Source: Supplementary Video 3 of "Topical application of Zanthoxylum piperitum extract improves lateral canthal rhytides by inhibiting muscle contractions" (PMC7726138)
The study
The authors look for compounds that act on muscle contraction in a way similar to botulinum toxin type A, without injection. They set up two contraction assays, one in co-cultured nerve-like and muscle cells and one in whole C. elegans, and use them to test compounds such as the peptide acetyl hexapeptide-8 and a plant extract.

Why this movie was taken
It is the control example for the worm assay, paired with a movie of peptide-treated worms. Worms are wild-type N2 young adults from a synchronized culture. In the assay, worms spend 1 h at 20 °C in M9 buffer with or without compound, are washed, moved to fresh M9 in 24-well plates, left 1 min, then filmed on an EVOS microscope. The exact control solution is not stated. Single panel, no fluorescent marker; worms are dark on a pale background. Each body bend is counted as one muscle contraction, over 30 s. Frame interval and scale are not given. The first and last frames show different worm arrangements; whether the field changes is not stated.

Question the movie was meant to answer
How do control worms move in liquid, and how often do their bodies bend?

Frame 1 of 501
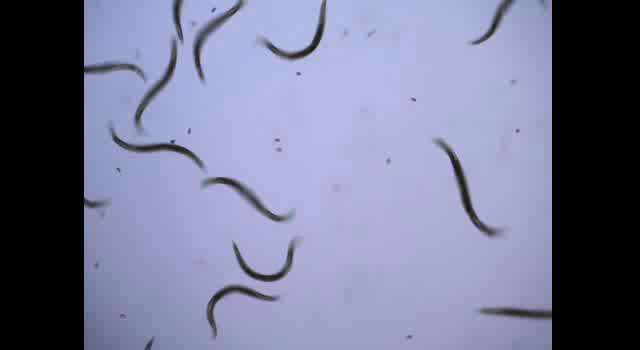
These are young adult C. elegans suspended in M9, and their neuromuscular system is the subject. Each worm bends using 95 body-wall muscle cells arranged in two dorsal and two ventral bands, pulling against a springy cuticle and pressurised body. From other work, cholinergic motor neurons contract muscle on one side while driving GABA neurons that relax the opposite side; stretch-sensitive feedback helps pass the bend along the body. In water-like liquid, low resistance favours long, shallow-wave swimming bends, typically one to two cycles per second in healthy adults. Transmitter release at these synapses needs SNARE proteins, including SNAP-25, the botulinum toxin A target that acetyl hexapeptide-8 was designed to imitate. Bend rate therefore reports the whole chain from neuron to muscle, and these control worms supply the baseline.

The worms appear to be already swimming, caught at different phases: several are single C-shaped arcs, with muscle on the inner side presumably shortened, while others hold gentle S-shapes, probably mid-switch between opposite bends. Many heads and tails are smeared while midbodies stay sharper, as expected if the ends sweep fastest, although defocus could contribute. None is coiled or obviously limp, but one frame cannot give a bending rate.

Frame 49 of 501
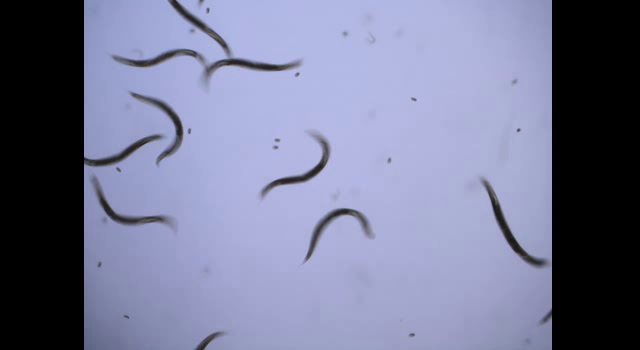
These control worms keep swimming by repeatedly switching which side of the body shortens, so excitation and relaxation are being handed between dorsal and ventral muscle about every five frames. The upper-central swimmer goes from a U through a shallow S to the opposite arch, and the two mid-field worms also reverse curvature, out of step with it. Each regains the same posture after about ten frames, with the intermediate postures visible, so that is one full cycle and each animal runs on its own rhythm. The S-shapes support the earlier idea of a bend travelling along the body while its opposite replaces it, probably coordinated by motor circuits and stretch feedback.

Thrust is modest, roughly an eighth of a body length per cycle, while small oval particles, possibly eggs, stay put, so the field has not moved. On the left, two worms cross and separate, still bending, probably at different depths. Some briefly look straight, either mid-switch or bending out of the plane. Without a frame interval, the cycle can be given in frames but not in seconds.

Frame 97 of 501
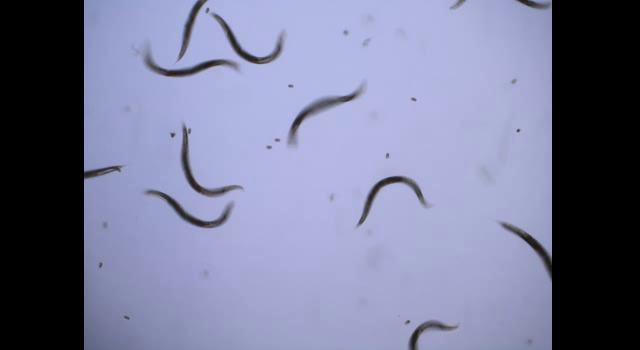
The control worms' motor rhythm is not flagging: each animal keeps passing contraction between dorsal and ventral muscle, again about once per ten frames for a full cycle. The lower mid-field worm goes from arch to opposite U, looks straight for several frames, and arches again; its neighbour repeats its postures several times over the interval. Both drift by less than a body length.

Straight moments are probably not lapses in muscle drive. The lower mid-field worm and one on the left look straight with sharp ends, though ends sweeping through a switch should blur. While straight, both shorten and regain length with dips about five frames apart, the lower one to roughly three quarters of its length. That is half a swimming cycle, as expected if the worm rolled and its bends now point toward and away from the viewer. Such hidden bends would escape a counter.

Three worms overlap near the top, keep bending, then separate. An egg-like particle beside one shifts as that worm sweeps past, then stops, suggesting that bending pushes nearby liquid and momentum dies quickly; most other particles stay put.

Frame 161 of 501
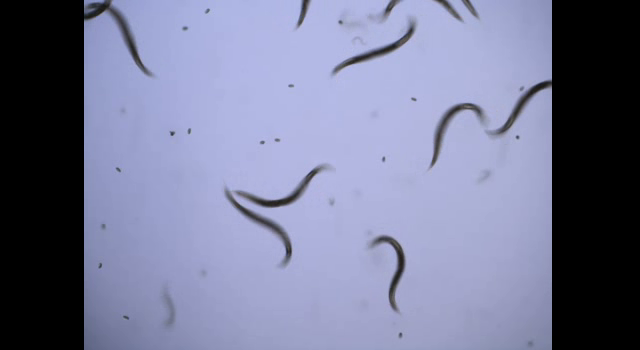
The control worms keep up their alternating dorsal and ventral contraction, and they turn it into steady progress. The upper-central and right mid-field swimmers each travel about a body length, while the lower worm swims fully into view, with no sign of fatigue.

The cycle is unchanged at about ten frames. Several worms, including the lower one's hook and the swimmers near the top, regain nearly the same posture at that spacing, and their blurred ends argue against held contractions.

The upper-central worm turns straight and sharp for about ten frames, then arches strongly. While straight it shortens to about four fifths of its length twice, five frames apart, so its muscles probably kept their normal rhythm while it was rolled and its bends pointed along the line of view. Two left-hand worms overlap, briefly align, then take different postures once apart. Neighbours can synchronise in other C. elegans work, but here contact brings no lasting common rhythm, consistent with each worm's own motor circuit setting its timing.

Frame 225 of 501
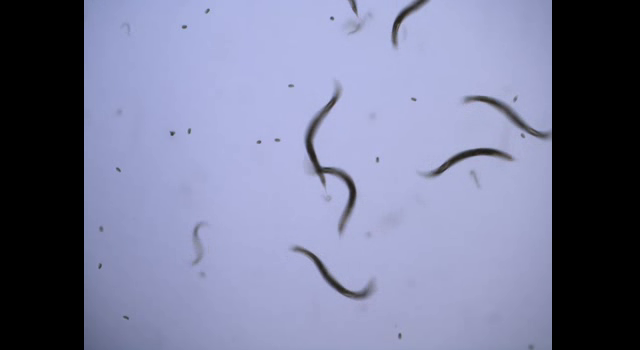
The control worms are swimming head-first, with muscle waves starting near the head and passing tailward. The three central worms each advance toward their faster, more blurred end, while the trailing end stays sharper and tapered. Each new bend also appears in the leading half first and reaches the trailing half about two frames later, roughly a fifth of a cycle. This fits forward locomotion, in which the head swings widest and its contraction is relayed down the body. The uppermost turns through roughly a right angle as it travels about a body length, probably because its bends are stronger on one side or it rolls.

These three keep a cycle of about ten frames. Near frames 186–192 every worm jumps in posture together three times. Independent swimmers should not shift phase together, so this is a recording gap and not a shared signal.

Several much smaller worms also change curvature. They are probably larvae, which strengthens the reading of the oval particles as eggs and means adult bend counts should exclude them.

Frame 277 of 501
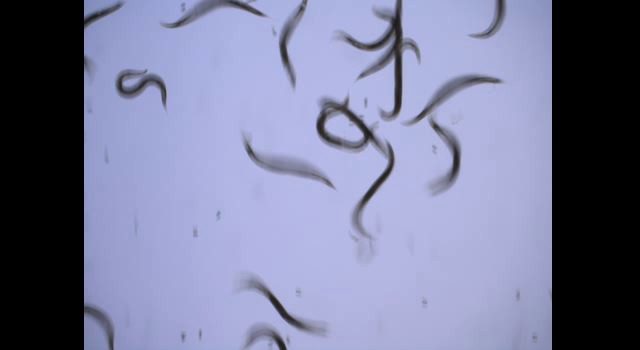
The control worms keep alternating dorsal and ventral contraction, and a newly revealed group shows the same vigorous motor drive. The right mid-field worm passes from arch to U and back repeatedly, still taking about ten frames per cycle before the view moves, and the small larva also reverses its curvature.

The field itself then moves, in one bout from about frame 253 and a second from about frame 273. The eggs, which cannot swim, shift together with the worms, so the crowd arrived by a change of view, not by aggregation, and travel from here is no measure of thrust. Motion smear and doubled outlines also make midbody blur unreliable as a sign of muscle activity.

One left-hand newcomer holds a tight S with one end almost closed onto the body, probably a deep turn from strong one-sided contraction. The central ring is probably overlapping worms rather than one coiled, paralysed animal. With worms entering and leaving, bends must be counted per animal while it remains trackable.

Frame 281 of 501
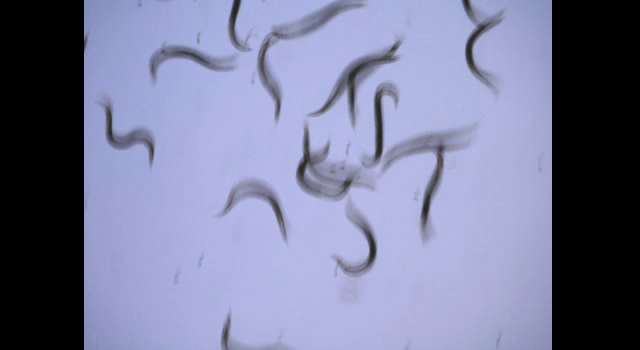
The control worms' dorsal and ventral muscles each take a turn contracting in these frames, but the pace cannot be read from them. The right mid-field worm passes from an arch through straight to a U within about two frames, then appears as an arch again in a single step. The left mid-field worm goes from a U through an S to the opposite arch. In that last step all the worms and eggs shift together by nearly a third of a body length and several worms jump in posture, so frames were probably lost while the view moved. The earlier ten-frame cycle therefore stands.

Drive is not uniform. One worm keeps a straight midbody with oppositely hooked ends while its neighbours reverse, and only its tips blur. The tight-S worm partly opens, then holds a looser S. These may be brief pauses or turns, which would lower individual bend counts even without treatment.

The ring resolves into two worms: one stays curved while the other swings across it, confirming overlap. The shared displacement of eggs and worms is not swimming.

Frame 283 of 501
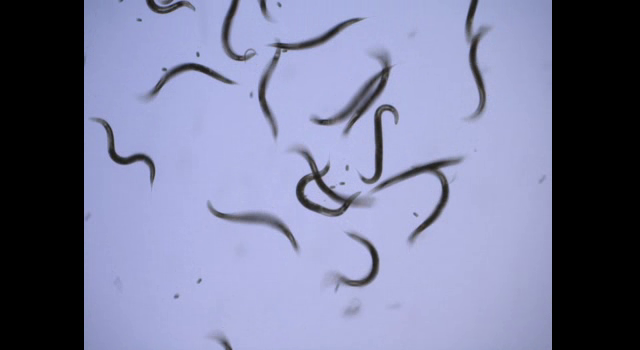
The swimming worms are passing contraction along the body, replacing one bend with its opposite from one end. In the left mid-field worm, the free left end lifts out of the arch first, the midbody then flattens, and the right end still carries the old bend, leaving an S. This stepwise order fits a travelling wave better than all the muscle on one side switching at once. Several neighbours also reshape, including one at right that goes from nearly straight to a C.

Other worms hold still. The hooked worm, the tight-S worm and the curved member of the crossing pair keep their shapes and are now sharp. The hooked worm's earlier tip blur therefore came mainly from the shifting view, not from bending. Because the cuticle is springy, these held bends probably need sustained muscle tone, on opposite sides at the two hooked ends, so pausing is likelier than limp paralysis.

The eggs also sharpen as the view slows, making posture easier to judge.

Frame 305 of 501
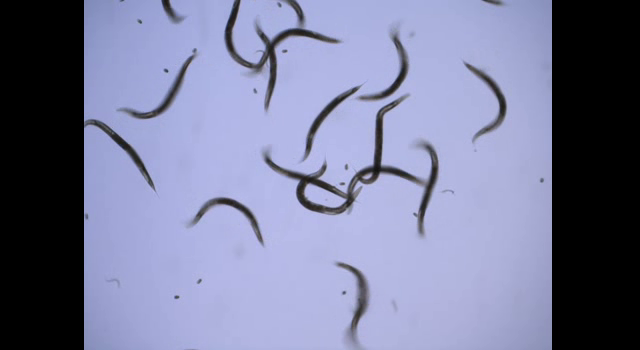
The paused worms are starting to move while their neighbours swim on, so the held postures were not fixed paralysis. The hooked worm opens only its upper bend, over about ten frames, while its midbody and lower hook stay put. The lower end tapers to a fine, tail-like point, so the moving end is probably the head, whose muscles and motor neurons can act semi-independently of the body. The tight-S worm loosens little by little, then unfolds almost straight within four frames; its right end also carries a hair-fine, tail-like tip. One curved member of the crossing pair still holds its C. In other work, resting worms in liquid hold a sharply bent posture [PMC7478975], so a quiet bout fits.

In the active worms, the muscle rhythm stays regular. The lowest swimmer reverses its C in about five frames and regains each posture after about ten; the pair near the top roughly does too, then separates. The eggs now stay in place, so these movements belong to the worms. Control bend counts therefore mix steady swimmers with pausing ones.

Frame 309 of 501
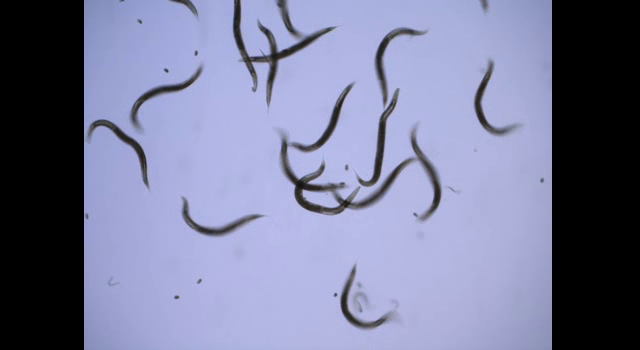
The swimming worms each complete roughly one switch from contraction on one body side to the other, and every step is visible. The left mid-field worm goes from arch through a shallow S to a U in four frames, while the lowest and far-right worms reverse their C-shapes. No extra cycle is hidden between these postures, so a full cycle of about ten frames holds. If the 501 frames span the 30 s count, which is a guess, that is about 1.6 cycles per second, normal for healthy adults.

In the swimmer above the hooked worm, the upper end curls the new way while the lower end keeps the old bend, so the wave travels along the body, probably from the head.

The hooked worm keeps straightening only its probable head bend; its lower hook and the C-shaped worm hold, so local tone persists. The former tight-S worm, now unfolded, slowly curls the end opposite its fine tail, without a swimming beat. An egg beside the lowest swimmer shifts as the midbody sweeps toward it, consistent with pushed liquid.

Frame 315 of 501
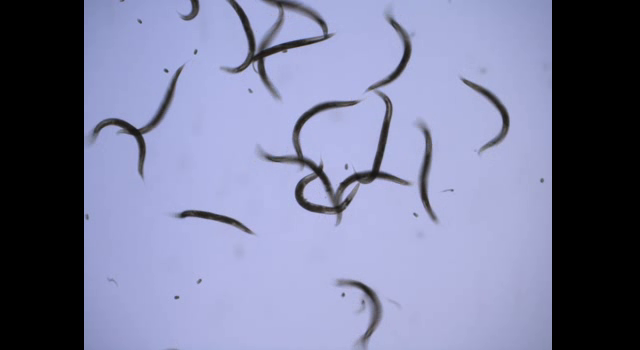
The hooked worm now contracts the opposite side of its probable head: that end passes through straight and bends the other way, while the midbody stays straight and the lower hook holds. The bend does not visibly travel tailward in these frames. The head circuit is probably active without recruiting the body, which fits other work in which several sections of the forward circuit can generate rhythms on their own [PMC5780042]. The C-shaped worm still holds its posture.

The steady swimmers keep their rhythm. The lowest, the far-right worm and the one above the hooked worm each reverse their C once in about five to six frames, again half of a ten-to-eleven-frame cycle. In the lowest, the blurred lower end curls first and the upper end follows, supporting a wave starting at a probable head.

The left mid-field swimmer goes from U to a nearly straight profile about four fifths of its usual length, with one blunt end, probably rolling so its bend points toward or away from the viewer. A two-dimensional count could miss that contraction.

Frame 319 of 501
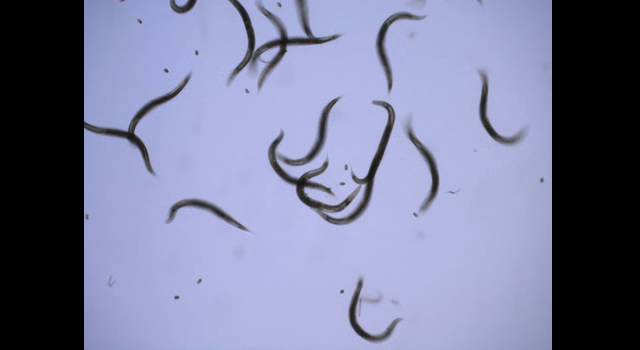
The swimmers are starting new bends at one end before the old ones have left the other, as expected if each head-end contraction is relayed tailward through motor circuits and stretch feedback. In the worm just right of the hooked one, the upper end curls, the bend moves into the midbody, and that end already swings back while the bend persists below. The lowest and far-right swimmers likewise lead with their blurred lower ends, reversing their C-shapes within four to five frames, in step with a cycle of about ten.

The left mid-field worm regains its length, stays straight briefly, then arches, which supports a passing roll or tilt rather than lost muscle drive.

The hooked worm slightly tightens its new head bend, but its straight midbody and lower hook hold; the bend still recruits no body wave. The C-shaped worm also holds, while the swimmer crossing both flips from an arch to a U. Contact therefore does not rouse the paused worms here.

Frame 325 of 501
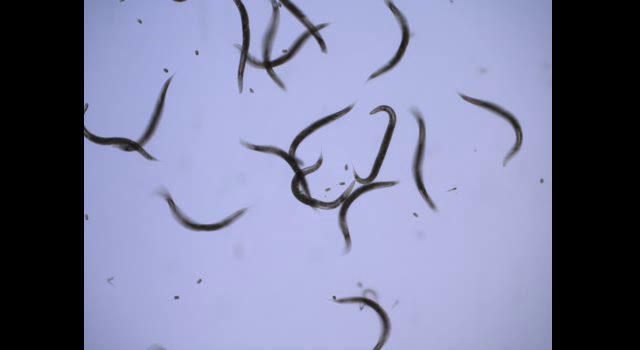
The steady swimmers each hand contraction to the opposite body side once more, and the switch is quick. The lowest holds its U for about two frames, whips through a blurred, nearly straight shape, and is already bending the other way two frames later. That blur separates a true switch from the sharp straight profiles seen during rolls. The left mid-field worm's left end lifts first, and its right end follows until a full U forms, again fitting relay from a probable head. These reversals take about five frames, supporting a cycle near ten.

The hooked worm curls its probable head slightly further, while its midbody and lower hook stay set. The C-shaped worm keeps its bend but shifts slightly as neighbours sweep past, probably carried passively. Its shape resists that push, as sustained muscle tone and a stiff cuticle would allow. An egg beside the lowest swimmer's upper end also shifts, while other eggs stay put.

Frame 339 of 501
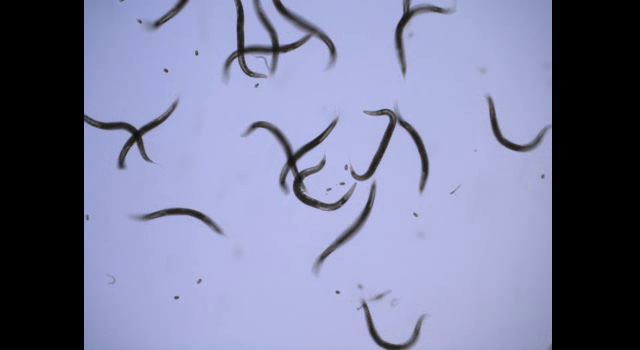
The steady swimmers run a remarkably regular motor rhythm. The left mid-field, lowest and far-right worms each reverse their bend and return to nearly the same posture after nine to ten recorded frames. One frame is lost early in this stretch, so the true cycle remains ten to eleven.

One left-hand swimmer crossing the C-shaped worm changes its profile instead. Its upper tip first shows as a dark, blunt end, as if pointing along the line of view; the worm then stays straight and sharp for about one neighbour's cycle before its upper end curls again. A roll that hides its bends is therefore likely, though a brief lull in dorsal and ventral drive cannot be excluded.

The hooked worm gradually opens its probable head tip and begins a slight counter-bend, while the midbody and lower hook hold. Near the top, a straight worm slowly builds a J at one end, again without an evident body wave. Local, slow bends like these probably should not be counted with full swimming bends.

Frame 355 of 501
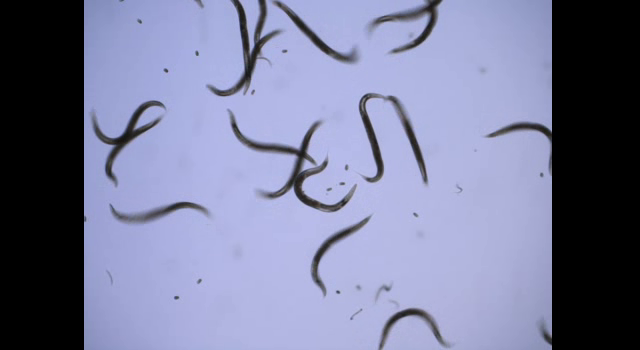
The hooked worm's probable head has now reversed its bend a second time, so its head muscles are alternating slowly while the rest of the body stays out of the rhythm. The tip counter-bends first, the old bend persists briefly behind it, then fades near the neck as the new bend deepens. Relay therefore seems to work over a short distance but not to engage the midbody, perhaps because midbody motor circuits are quiet. The head has taken roughly 40 frames to come back to its original side, about four swimming cycles. Meanwhile the straight midbody and lower hook swing round together, probably turned passively by the sweeping head.

The former tight-S worm at left starts a different programme. Its hair-fine tail curls first, the bend then runs toward the head, and the tail already bends the other way behind it. Waves running from tail to head indicate backward swimming.

The lowest and far-right swimmers regain similar postures after about 11 frames. The swimmer below the C-shaped worm straightens at nearly full length, then bends again from its lower end, a brief lull or a roll. The C-shaped worm still holds, despite neighbours sweeping across it.

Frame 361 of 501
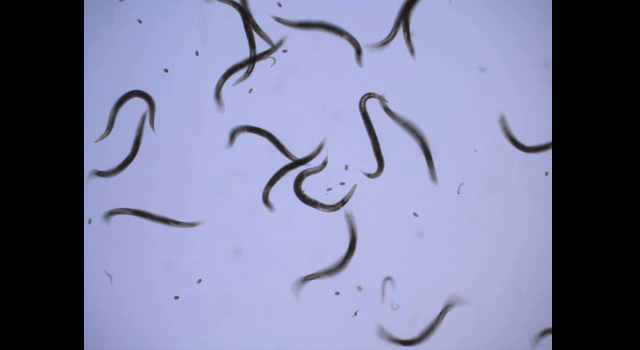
The steady swimmers each hand contraction to the other body side again, with the next bend starting at the leading end while the last is still in the midbody. The worm just right of the hooked one shows this best: its upper end curls, the bend moves down into the midbody, and that end then swings back, leaving an S. The left mid-field and lowest swimmers likewise start their next switch at their left and right ends, probably the heads.

The backward-swimming worm at left shows the reverse order. Its fine tail hooks over at the right while the preceding bend moves on toward the head.

The swimmer below the C-shaped worm reverses its C in about four to five frames, so its earlier straight spell was isolated and gives no sign of slow muscle or fatigue.

The hooked worm keeps its new head bend, with midbody and lower hook unchanged, even as its neighbour's probable head sweeps close by. No withdrawal follows, though they may lie at different depths. The C-shaped worm also holds, while both swimmers overlapping it keep bending.

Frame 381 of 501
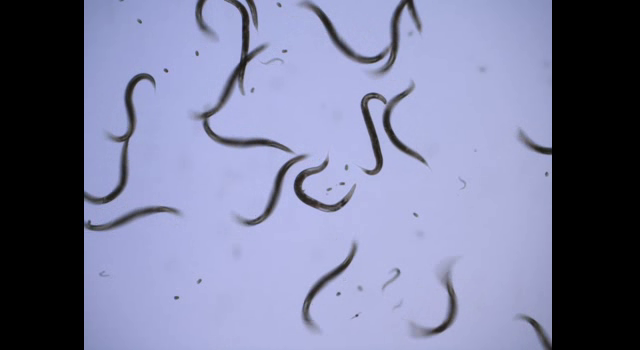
The upper worm of the left-hand pair, the former tight-S worm, keeps swimming backward with deep bends. Its right end, which carries the hair-fine tail, counter-bends and curls almost back on the body. That bend then moves through the midbody toward the head over about 13 frames, while the tail starts the opposite bend. From other work, backward waves are driven by A-class motor neurons, with oscillators separate from the forward ones [PMC5780044]. This wave is slower and tighter than a swimming bend, and a simple count could undervalue the muscle work.

Four swimmers, near the top and beside the C-shaped worm, look straight and sharp for several frames, then bend visibly again; in one the left tip bends first, after turning dark and blunt as if pointing at the viewer. These are probably rolls that hide continuing bends, though brief lulls in drive are possible. The lowest and far-right worms regain their postures after ten frames meanwhile, so the recording did not stall.

The hooked and C-shaped worms hold, even as a neighbour sweeps across the hooked worm's head.

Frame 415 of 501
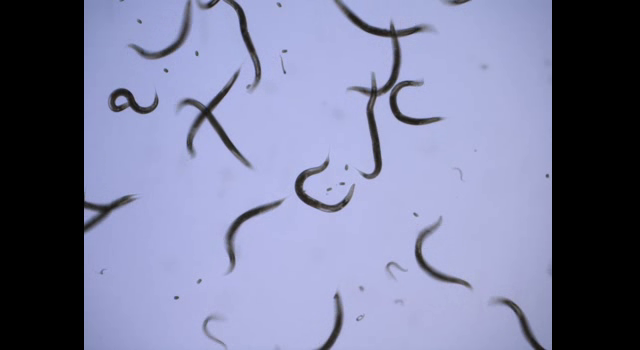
The upper left-hand worm now ends its backward swim in a coil and holds it. The last bends run from the fine tail to the head, and the head end closes into a ring by about frame 398 while a counter-bend stays near the tail. The worm then remains sharp and locked for about 17 frames, so strong, opposed local contractions probably persist. In other work a reversal is often followed by a deep turn in which a pulse of head curvature adds to the body wave [PMC5030097], which this resembles. Coiling therefore also occurs in controls.

The crossing pair near the coiled worm look straight around the same time, their left-hand ends becoming dark and blunt, before both bend again from those ends, probably heads. End-on tips suggest that their bends briefly pointed along the line of view, not that drive ceased; the shared timing may be chance.

After holding its hook, the hooked worm opens its probable head within about 11 frames, just after a neighbour's end sweeps near. Touch could contribute, but earlier encounters had no such effect. Its midbody and lower hook, and the C-shaped worm, still hold.

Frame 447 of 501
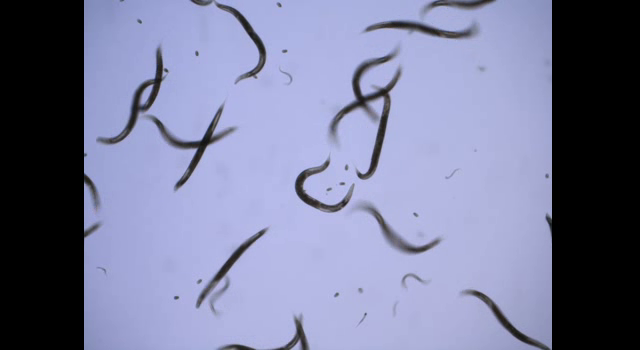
The coiled left-hand worm releases its held contraction and returns to making full body bends, so the coil was a reversible motor act. Its ring opens within about five frames. The freed head then sweeps outward, bends the other way and makes a deep C, while the fine tail trails and each bend now passes from head to tail. The animal has therefore gone from backward swimming through a deep turn to forward swimming, the sequence C. elegans often uses to change direction.

The crossing pair resumes about 11-frame cycles and stays nearly in step, until one looks straight while the other bends on. Similar intrinsic rates could explain the shared rhythm. The left mid-field swimmer also looks briefly straight.

Both ends of the hooked worm foreshorten for about 15 frames, its head tip turning end-on, so it probably rolls partway; its head then bends to the other side while midbody and lower hook stay set. The C-shaped worm has held for about 165 frames, some 15 swimming cycles. A sustained resting posture is the likelier explanation, but injury or death cannot be excluded.

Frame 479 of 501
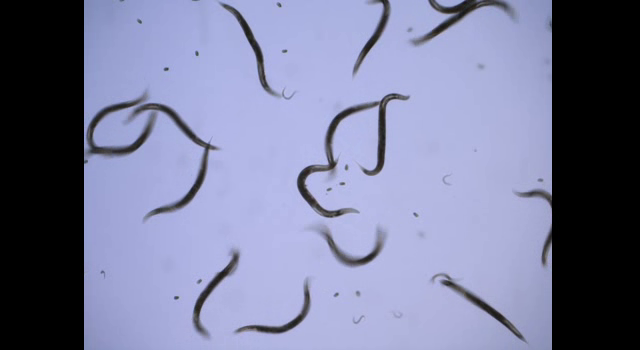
The C-shaped worm finally changes its own posture, so injury or death now looks unlikely. Its lower end uncurls gradually over about 25 frames, finishing nearly flat with a slight counter-bend at the tip, while its upper, finely pointed end swings in toward the opening of the C. A neighbour touches that upper end and may move it, but brief pushes would not explain the gradual opening of the lower one. The midbody keeps its curve, so muscle tone is probably being adjusted locally without starting a swimming wave.

The hooked worm again reverses its probable head bend, passing through straight within about ten frames, while the lower hook holds and the midbody tilts, probably passively.

Swimmers that looked straight are visibly bending again: the left mid-field worm and the straight member of the crossing pair both show alternating bends. The partner also straightens sharply, then resumes; the two now reverse together, each cycle lasting about 11 frames. The swimmer below the C-shaped worm keeps the same rate, giving no sign of fatigue late in the recording.

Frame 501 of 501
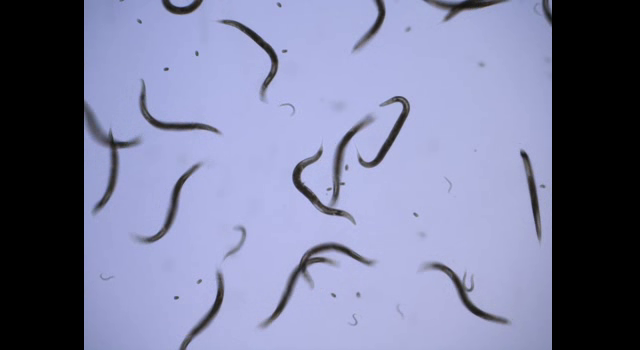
The two quiet worms end the recording still adjusting muscle tone locally, beside neighbours that swim with undiminished rhythm. The C-shaped worm bends its lower end further into the counter-bend, while its finely pointed upper end, probably the tail, swings back outward. The midbody keeps its curve, so both ends change slowly without a swimming wave. The hooked worm carries its probable head through straight into the opposite hook within about ten frames. Its lower hook holds and its midbody tilts, again probably passively.

Four swimmers, among them the one below the C-shaped worm and the lowest, regain similar postures after about 11 frames. Shorter repeats fall where frames were lost, so they do not show a faster rhythm. The lower partner of the left-hand pair stays straight for about six frames with almost no shortening, which could be a true brief lull, then resumes bending.

The control baseline is thus vigorous, but includes rolls that hide bends, a reversal with a coil, and quiet worms making only local bends. If 501 frames span 30 s, still a guess, a steady swimmer would make about 48 full cycles, or 95 single-sided bends.

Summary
These control worms swim by contracting dorsal and ventral body-wall muscle in alternation. From other work, cholinergic motor neurons excite one side while GABA neurons relax the other, and stretch feedback helps relay each bend. Most worms kept this rhythm from frame 1 to frame 501, without visible fatigue: a full cycle took about 10–11 frames both early and late. Nearly all trackable swimmers moved toward the faster-sweeping end, probably the head, and each bend reached the trailing half one to three frames later. Each cycle moved a mid-field worm forward by only about an eighth of a body length. The view moved in two bouts between frames 253 and 284, bringing in a new group, so few worms can be followed throughout.

Not every worm swam steadily. Many swimmers briefly looked straight; several shortened and lengthened every half cycle meanwhile, so they were probably rolled and still bending. One worm swam backward from about frame 341, coiled its head end for about 17 frames, then uncoiled and swam forward (to frame 447). The hooked worm bent mainly its probable head, while the C-shaped worm held still until about frame 455, then changed both ends slowly. Neither began a swimming wave.

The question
The movie answers this partly. It shows clearly how most control worms move: vigorous, alternating C- and S-shaped bends that travel along the body, persisting to frame 501. Most bend continuously, but some reverse, coil or move only locally.

It does not give an absolute bend rate, because the frame interval is unstated and single frames seem to be lost from time to time. If 501 frames span 30 s, which is a guess, 10–11 frames per cycle gives roughly 48 cycles, or 95 single-sided bends. Rolled worms hide their bends, and the field change and quiet worms also make individual counts differ. Without treated worms here, it says nothing about compound effects.

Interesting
1. The hooked worm's probable head reversed its bend repeatedly (frames 305–501), each reversal taking about 20–70 frames against about five in a swimmer, while its body held its posture. In other work, resting worms in liquid hold a sharply bent posture [PMC7478975] and are scored as quiescent whatever the head does [PMC2834598]. A quiet bout with an active head circuit fits, but body damage is possible. Calcium imaging of head and body muscle, with touch or optogenetic stimulation of motor neurons, could test this.

2. The C-shaped worm held for well over 150 frames, then moved its ends. This is probably rest, less likely injury. Longer timestamped tracking, touch tests and imaging of sleep-active neurons such as RIS would help.

3. One worm reversed, coiled and swam forward again (frames 341–447). Its fine tail tip could be followed, and bends ran from tail to head before the coil and from head to tail after it, so I am fairly confident of the sequence. What triggered it is unknown. Imaging of AVA and RIV, neurons linked to reversals and deep turns, could show whether the usual circuit drives it in liquid.

